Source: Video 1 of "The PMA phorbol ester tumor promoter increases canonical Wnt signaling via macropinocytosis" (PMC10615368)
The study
The authors use Xenopus embryos, cultured cells and human tumour samples to ask whether PMA, a tumour promoter that does not mutate DNA, interacts with canonical Wnt signalling, and whether macropinocytosis (cell drinking) and lysosomes are involved.

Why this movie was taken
It is a live view of the cell surface in SW480, a human colorectal cancer line whose Wnt pathway is constantly active because of an APC mutation. The cell was transfected with myristoylated GFP (mGFP, green), which marks the plasma membrane. Left panel: control, DMSO alone, labelled 0-15'. Right panel: PMA (0.3 µM), labelled 20-35'. The caption and methods indicate the same cell before and after PMA. The panels play side by side although they were filmed one after the other, 15 min each, on a Zeiss Observer.Z1 microscope. Frame interval and scale are not given. Any arrowheads were added by the authors.

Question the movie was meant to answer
Does the plasma membrane behave differently in PMA than in DMSO alone, and if so, how, where and when?

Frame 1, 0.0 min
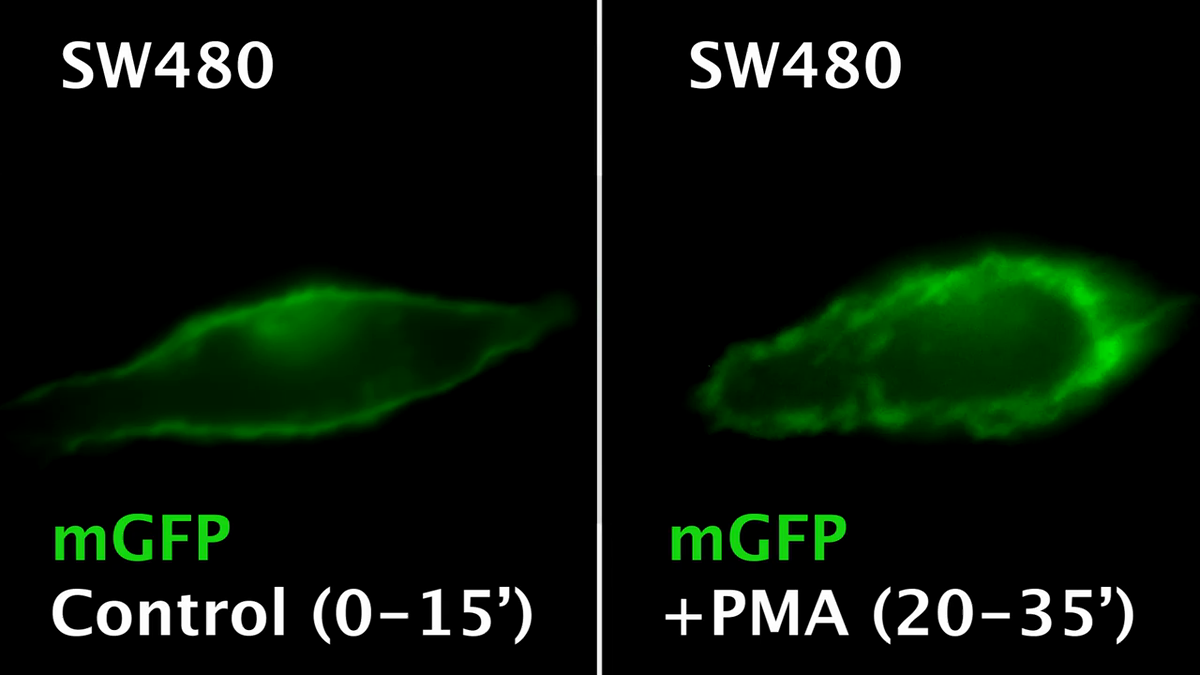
The plasma membrane of this SW480 cell is the system here. mGFP, anchored to its inner leaflet by a fatty acid, outlines the surface and any folds or vesicles made from it. Beneath it lies the actin cortex, which holds the membrane smooth or pushes it into ruffles. In macropinocytosis, ruffles fold back and seal, trapping fluid in large vesicles that can feed lysosomes. Truncated APC leaves β-catenin signalling on in this line. PMA mimics diacylglycerol and activates protein kinase C, which in other cells drives actin ruffling, so the test is whether it remodels a surface already under constant Wnt signalling.

In DMSO the cell is a stretched spindle with tapered ends, bounded by a thin, mostly smooth rim, so little ruffling is evident at this instant. In PMA the cell is shorter, with one blunt end, and its rim has become a broad, uneven band of mGFP-rich folds around a dim central area that probably includes the nucleus. The difference exists from the first PMA frame, so the response began before this recording.

The thick band probably reflects stacked ruffles, though partial retraction or widefield blur could contribute. No sealed macropinosome can be identified yet; only motion will show whether folds turn over and close.

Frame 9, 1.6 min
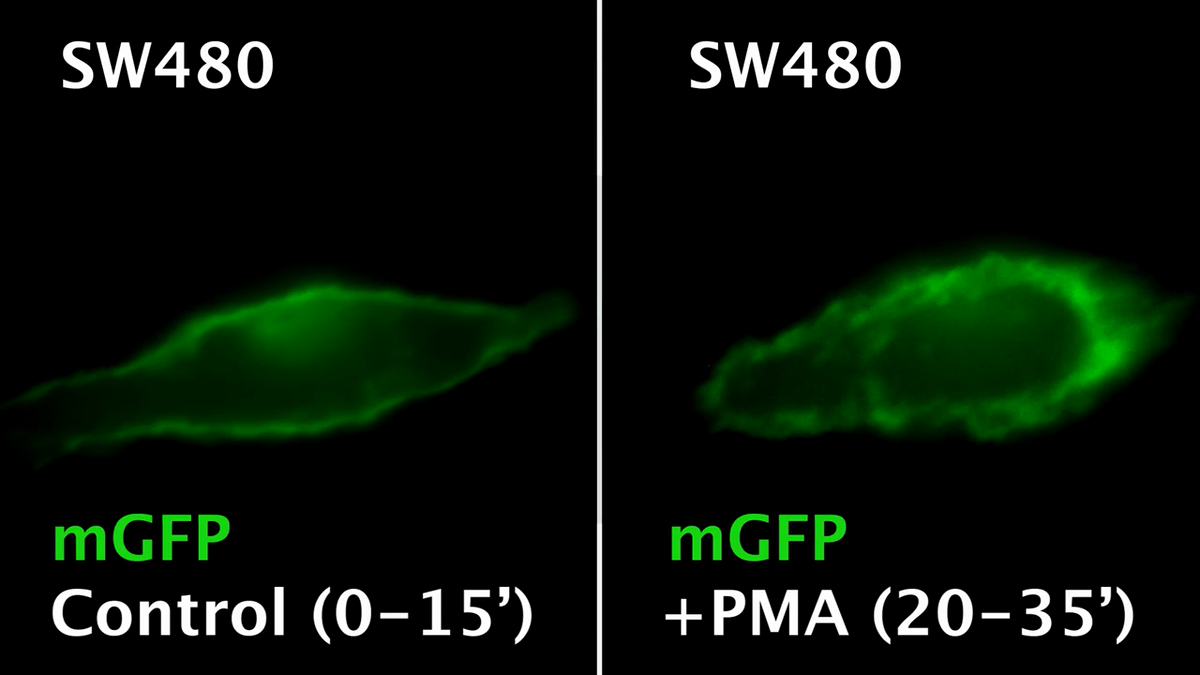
The PMA-treated cell is mostly holding its folded surface, with one small addition. Over about 1.5 minutes the main mGFP-rich folds stay recognisable in place, including the dense patch at the broad end and the inward-reaching strand near the narrower end. On the lower flank close to the broad end, a rounded protrusion begins to stand out from a rim that was even there at the start. Farther along the same flank, a loop of membrane around a dim pocket loses a little contrast but stays where it was, without visibly pinching inward. A slowly remodelling, actin-supported cortex would fit this. But mGFP does not show actin, and some of the inner band could be membrane already inside the cell.

The PMA signal dims overall while the outer edge looks slightly crisper, so bleaching or settling focus may explain part of the faint change, and the protrusion may partly be coming into focus.

The DMSO cell keeps its thin rim and spindle shape; its tip has not yet moved, although the membrane at the base of that tip shifts slightly inward. The two conditions therefore still differ, but no fold closure or new macropinosome is visible, and fluid uptake remains undemonstrated.

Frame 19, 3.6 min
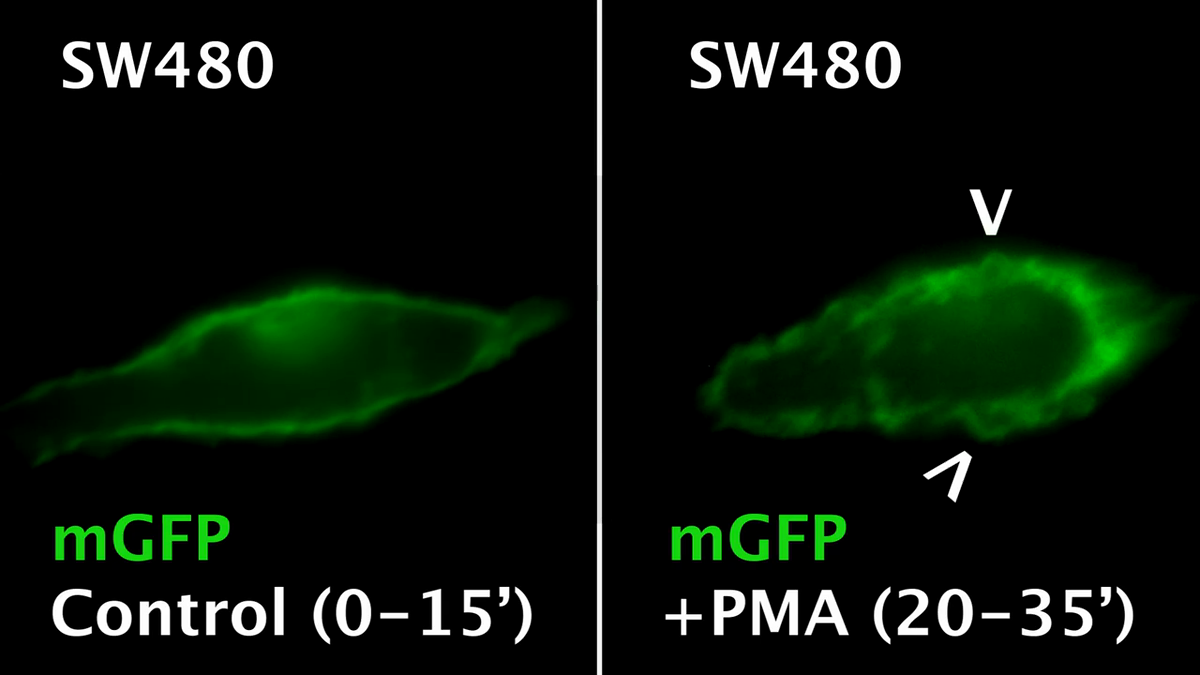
The PMA-treated cell is now reshaping its surface locally while the rest of the folded rim holds. On the lower flank beside the broad part of the cell, the loop of mGFP-rich membrane around a dim pocket, present since the start, becomes better defined and bulges slightly. The rounded protrusion nearer the broad end also stands out more sharply. The loop was therefore dimming earlier without being lost. Actin-driven ruffling, probably downstream of protein kinase C, could do this, although neither is labelled. The cell is imaged only about every 1.2 minutes, so these changes are a step between two images and any faster ruffling would be missed.

The authors' arrowheads mark the loop and a small peak on the opposite flank, which was already present and changes little. The loop could be a cup beginning to enclose fluid, but it could equally be a curled ruffle seen edge-on; it stays joined to the rim, so sealing is not shown.

The DMSO cell is not inert. One tapered tip narrows and draws back by about 2% of the cell's length, and at the opposite end a small point on the lower corner brightens. Its flanks stay thin and largely smooth.

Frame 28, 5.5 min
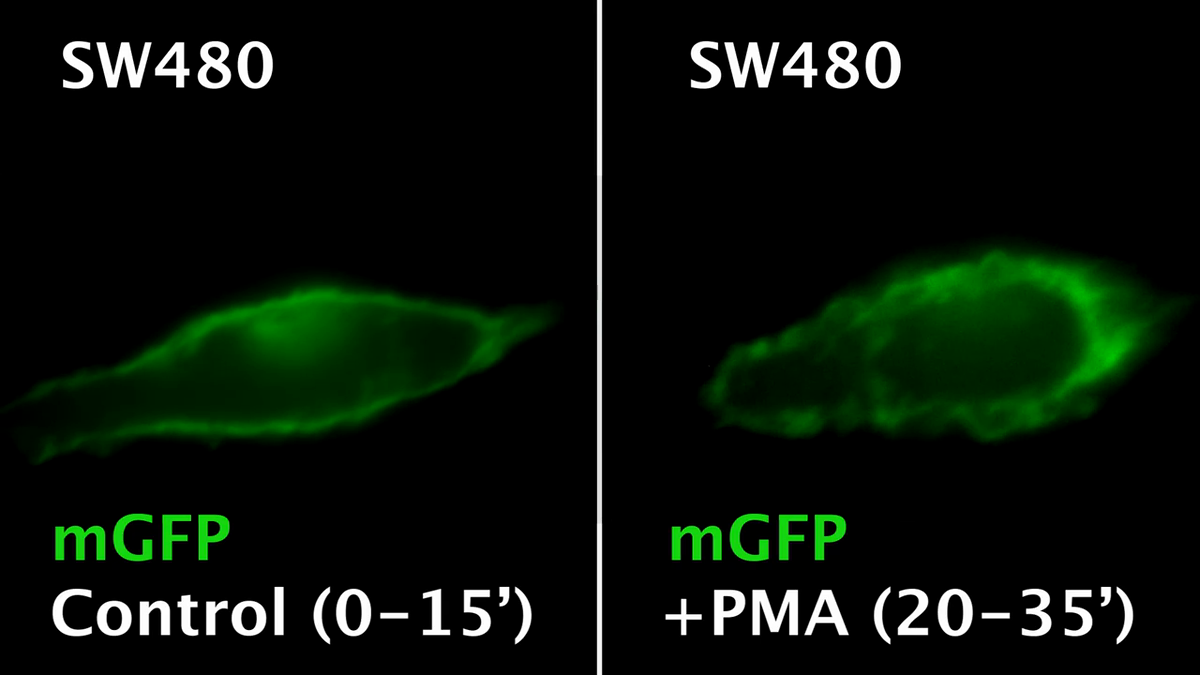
The PMA-treated cell is sustaining its ruffled surface with slow turnover, and neither marked fold has visibly sealed or collapsed. The fold on the lower flank stays in place for about two minutes as a rounded, mGFP-rich outline around a dimmer pocket, its wall a little more sharply curved now but still continuous with the rim. The small peak on the opposite flank also persists and looks more loop-like. Such persistence suggests supported structures, probably held by cortical actin. A macropinocytic cup would look like this before closing, but so would a standing ruffle; a detached ring moving inward would tell them apart, and none is seen.

The clearest new change is nearer the narrower end, where the lower rim was nearly even and now breaks into scallops separated by small notches. New ruffles are therefore appearing while PMA is present, beyond those already there at the start. The inward strand beside them grows fainter, through membrane rearrangement, a slight focus shift or bleaching.

The DMSO cell continues to draw in one tapered tip slightly while its flanks stay thin and largely smooth, so its motion is mainly at its ends.

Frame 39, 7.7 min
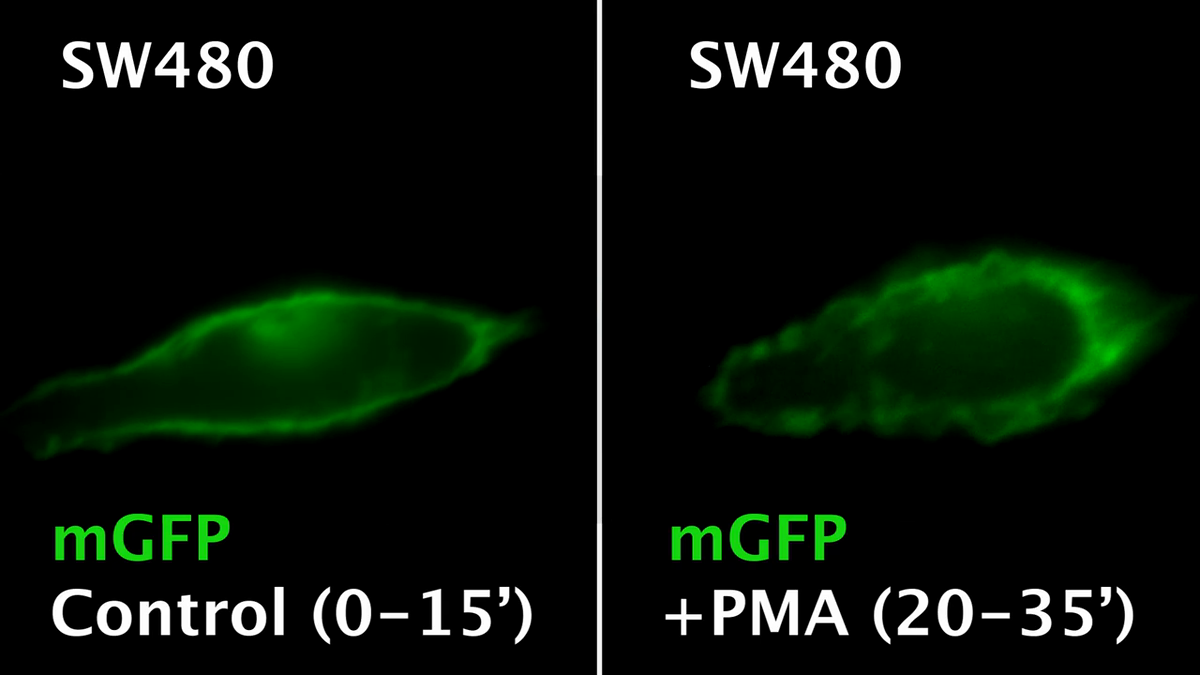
The PMA-treated cell is reworking individual folds while its ruffled rim as a whole persists. The fold on the lower flank changes from a rounded outline to a more pointed, V-shaped one, and the dim pocket inside it becomes less distinct by the end. It remains part of the rim and no ring separates inward, so this looks more like a ruffle changing shape than a cup that has sealed, although a closure out of the focal plane could be missed. The small peak on the opposite flank also sharpens. Beside it, toward the narrower end, a faint veil of mGFP-labelled membrane gradually extends beyond the main edge, probably a thin ruffle rising partly out of focus. Local actin assembly and disassembly could drive these changes.

The DMSO cell keeps withdrawing the same tapered tip, gradually and by a clearer distance now, while its flanks stay smooth. Its cortex can therefore move without PMA, but it retracts an end rather than folding along its sides.

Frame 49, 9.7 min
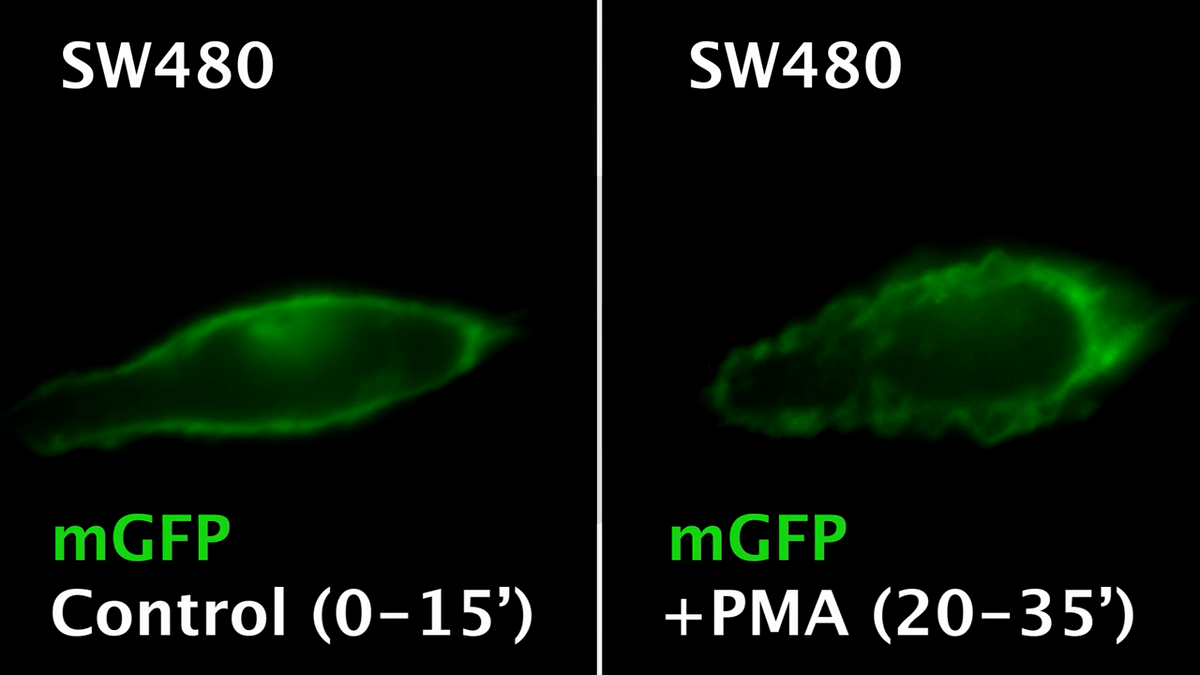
The DMSO cell keeps drawing in the same tapered end, though by less than over the preceding two minutes. The tip recedes by about 2% of the cell's length and the rim at its base moves inward with it, so this end of the cell is shortening rather than just losing a thin tip. The remnant thins and looks faintly split, as retraction fibres do in other cells when adhesions release unevenly. Cortical contraction with loss of adhesion probably drives this, though neither is labelled. The flanks remain smooth. A diffuse internal mGFP patch stays in place; it could be endomembrane near the nucleus or out-of-focus surface membrane.

The PMA-treated cell largely maintains its folded rim. The lower-flank fold stays V-shaped and attached, but the dim pocket inside it becomes visible again, so its earlier fading was not a lasting closure. A pocket that fades and returns in one place fits a standing ruffle that shifts its shape or its height in focus, and it does not rule out an open cup. Small folds toward the narrower end shift slightly along a jagged edge, and the faint veil persists. No vesicle visibly separates, so ruffling is supported but fluid uptake is not.

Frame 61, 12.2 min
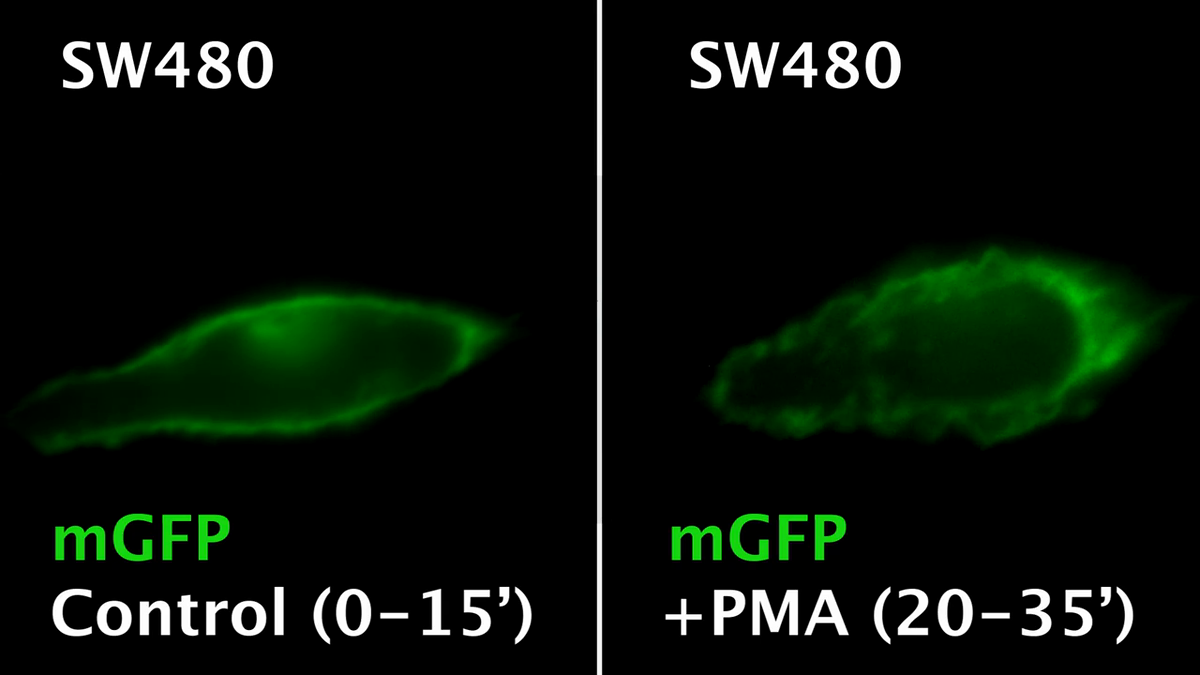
The PMA-treated cell is redistributing membrane inside its folded band, and a second enclosed-looking pocket becomes clear there. On the lower flank, between the V-shaped fold and the rounded protrusion near the broad end, a small dim compartment only about 3% of the cell's length across is now outlined all round by mGFP-rich membrane. A faint dim spot was there from the start, and now its wall is distinct. This is the most macropinosome-like structure so far, since folding ruffles can trap fluid where they meet; in macrophages most macropinosomes form when neighbouring ruffles collide (PMC8355319). But it stays at the rim and does not move inward, and widefield imaging cannot tell a sealed vesicle from a dip between ruffles.

The V-shaped fold and the peak opposite it both stay attached. The notch beside the V becomes shallower as neighbouring folds blend together, and on the upper flank toward the narrower end an inner strand sharpens into a line, probably a ruffle edge entering focus. Folds that last this long suggest continuing cortical actin support, probably sustained by protein kinase C.

The DMSO cell's retraction is slowing: the thin, split-looking remnant shortens toward a single point, while the rim at its base hardly moves. Its flanks remain smooth, so shortening one end has not produced PMA-like folding.

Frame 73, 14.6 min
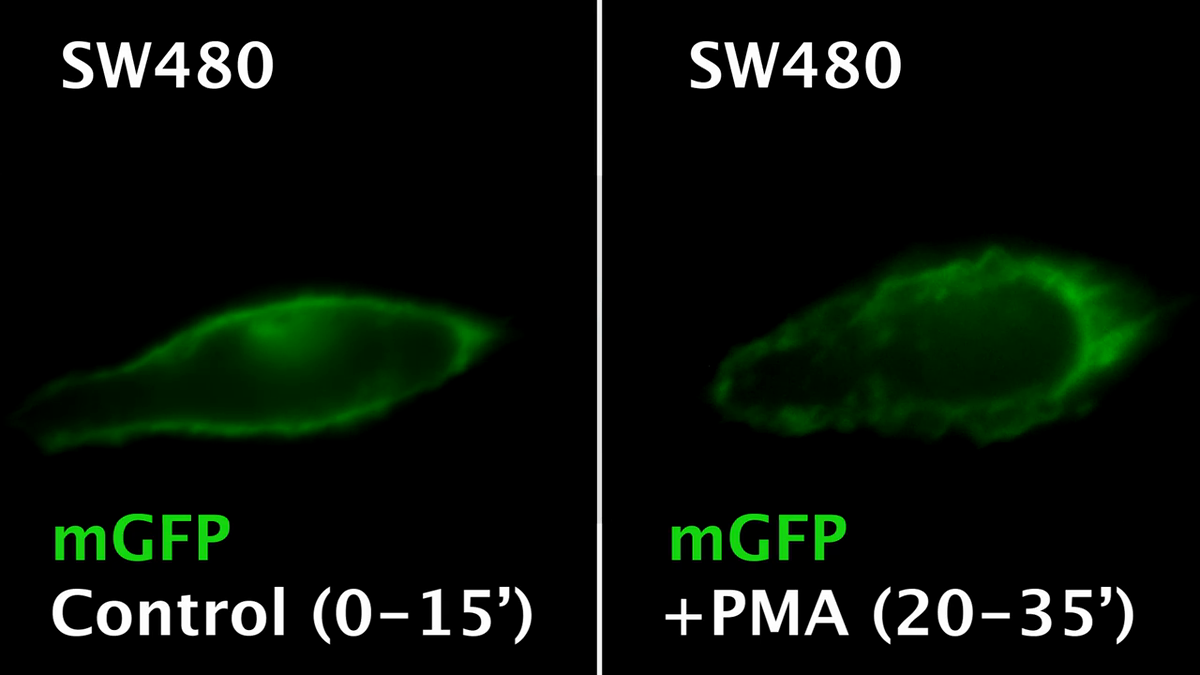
The PMA-treated cell is still ruffled, but less evenly than before. The upper rim near the narrower end, lumpy until now, is flattening into a smoother line, so ruffling there is being lost while it persists elsewhere. The V-shaped fold on the lower flank becomes blunter as the rim beside it evens out. The small ringed compartment next to it stays in place at the rim and does not move inward, and the peak opposite remains an arch over a dimmer pocket. At the broad end, the dense mGFP patch stretches into a band pointing toward the tapered tip, alongside fine strands already there. Local actin turnover under sustained protein kinase C activity could explain a ruffled state that outlasts any one fold, and an uneven decline in that activity could explain the flattening, but neither is labelled.

The DMSO cell draws in its short tip only slightly more, its opposite end also edges inward, and its flanks remain smooth.

Across these recordings, PMA is associated with lasting folds that differ by region, whereas the DMSO cell moves mainly at its ends. No vesicle visibly leaves the surface, so macropinocytosis remains plausible but would need a fluid tracer to show it.

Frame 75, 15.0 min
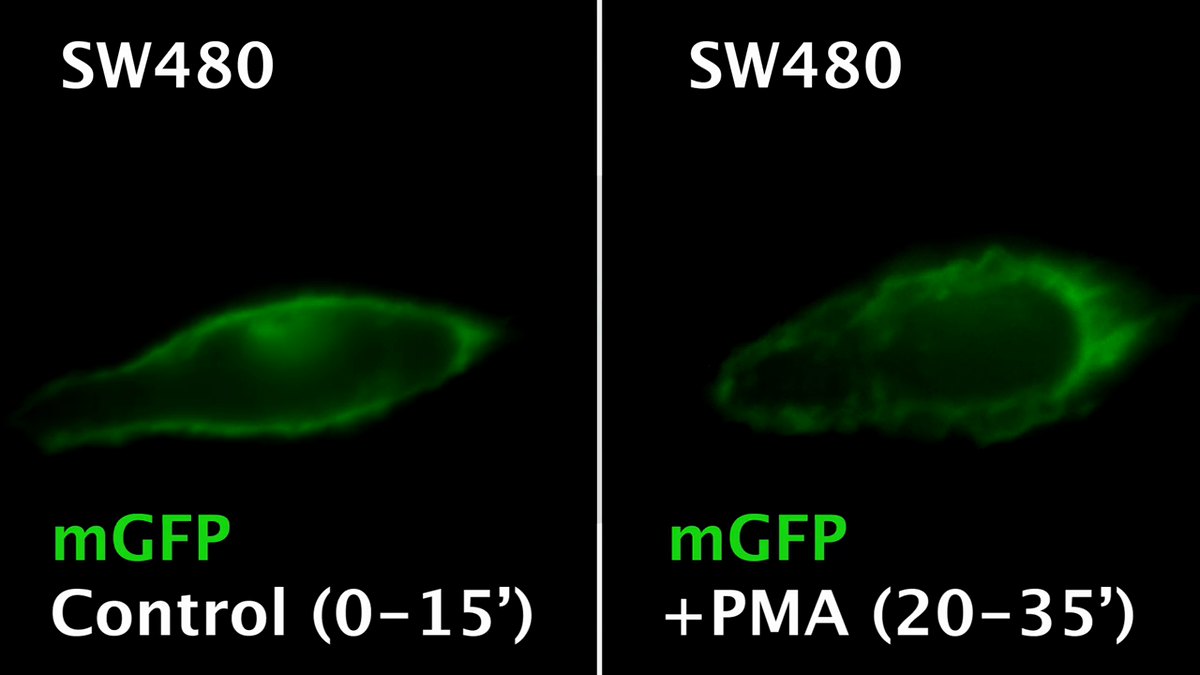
The PMA-treated cell makes one last small adjustment: its upper rim near the narrower end stays smooth and that end draws in very slightly, while the lower rim beside it loses some of its scallops. The peak, the blunted fold, the small ringed compartment and the strands at the broad end all keep their places, and no ring of mGFP-labelled membrane moves inward. Folds therefore persist from one image to the next, about 1.2 minutes apart, which fits slow turnover of an actin-supported cortex, although actin is not labelled. Faster events cannot be judged at this spacing; in macrophages, for example, ruffles can close in under a minute (PMC4310286).

The DMSO cell has no new image here, so its apparent stillness says nothing about its behaviour.

One limit on the comparison is that PMA was filmed second, apparently on the same cell, so elapsed time and light exposure could contribute to the difference. The mGFP signal fell by about 40% in PMA but by only about a tenth in DMSO, so late fading of folds may be partly bleaching. The DMSO cell's smooth flanks throughout its 15 minutes argue against a gradual drift into ruffling, but a DMSO cell filmed over the later period would test this directly.

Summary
MGFP outlines the plasma membrane of an SW480 cell whose APC mutation keeps Wnt signalling on. Cortical actin normally shapes this surface, and PMA, a diacylglycerol mimic, probably acts on it through protein kinase C. In DMSO the cell keeps thin, mostly smooth flanks for 15 minutes while it draws in one tapered end by about 12% of its length, starting around 2.4 minutes, fastest from about 4 to 8 and slow after 12. The opposite end draws in much less. In PMA the rim is a broad band of irregular folds from the first frame, so the change arose before this recording. Single folds then remodel over minutes: a lower-flank loop present from the start turns V-shaped by 7.7 minutes and blunts by 14.6, while the opposite peak persists. The lower rim near the narrower end becomes scalloped from about 4 to 6.5 minutes, and the upper rim there flattens after about 11. A small ringed compartment becomes clear in the lower rim from about 10 minutes but stays there. Each condition is imaged only about every 1.2 minutes.

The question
Yes, the membrane behaves differently, and the movie answers this clearly at a descriptive level for this cell. In PMA the surface is ruffled along both flanks and around the ends from 0.0 minutes, with new scallops at 4 to 6.5 minutes and partial smoothing near the narrower end by 15. In DMSO the flanks stay smooth and movement is mainly at one end. The movie only partly answers when, because onset falls before the PMA recording and fast events fall between images. It only partly supports PMA as the cause, since one cell was filmed in a fixed order. It does not show macropinocytosis, because no compartment visibly leaves the rim and no fluid tracer is present. Other work reports dextran uptake by SW480 cells without PMA (PMC11139033), so smooth flanks here do not prove that uptake is absent.

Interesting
1. Shortening begins before PMA. The DMSO cell ends about 17% shorter than it started. If magnification matches, the PMA cell starts slightly longer than that, so PMA ruffling did not simply continue the shortening. Moderate confidence; continuous filming through PMA addition, with a parallel DMSO addition, would test it.

2. A small compartment ringed by mGFP-rich membrane holds its place between two folds of the PMA cell to the end. It could be a macropinosome caught at the surface or a dip between ruffles. Low confidence; confocal stacks every few seconds with fluorescent dextran would distinguish these.

3. PMA may affect regions differently. The broad end keeps dense membrane and outward strands, while the narrower end gains scallops, then smooths and draws in slightly. Fading alone does not account for this, because the edge itself changes shape, although focus may contribute. The cause could be local adhesion or protein kinase C activity. Low to moderate confidence; actin, adhesion and kinase-activity reporters in many cells, with a protein kinase C inhibitor, would test it.

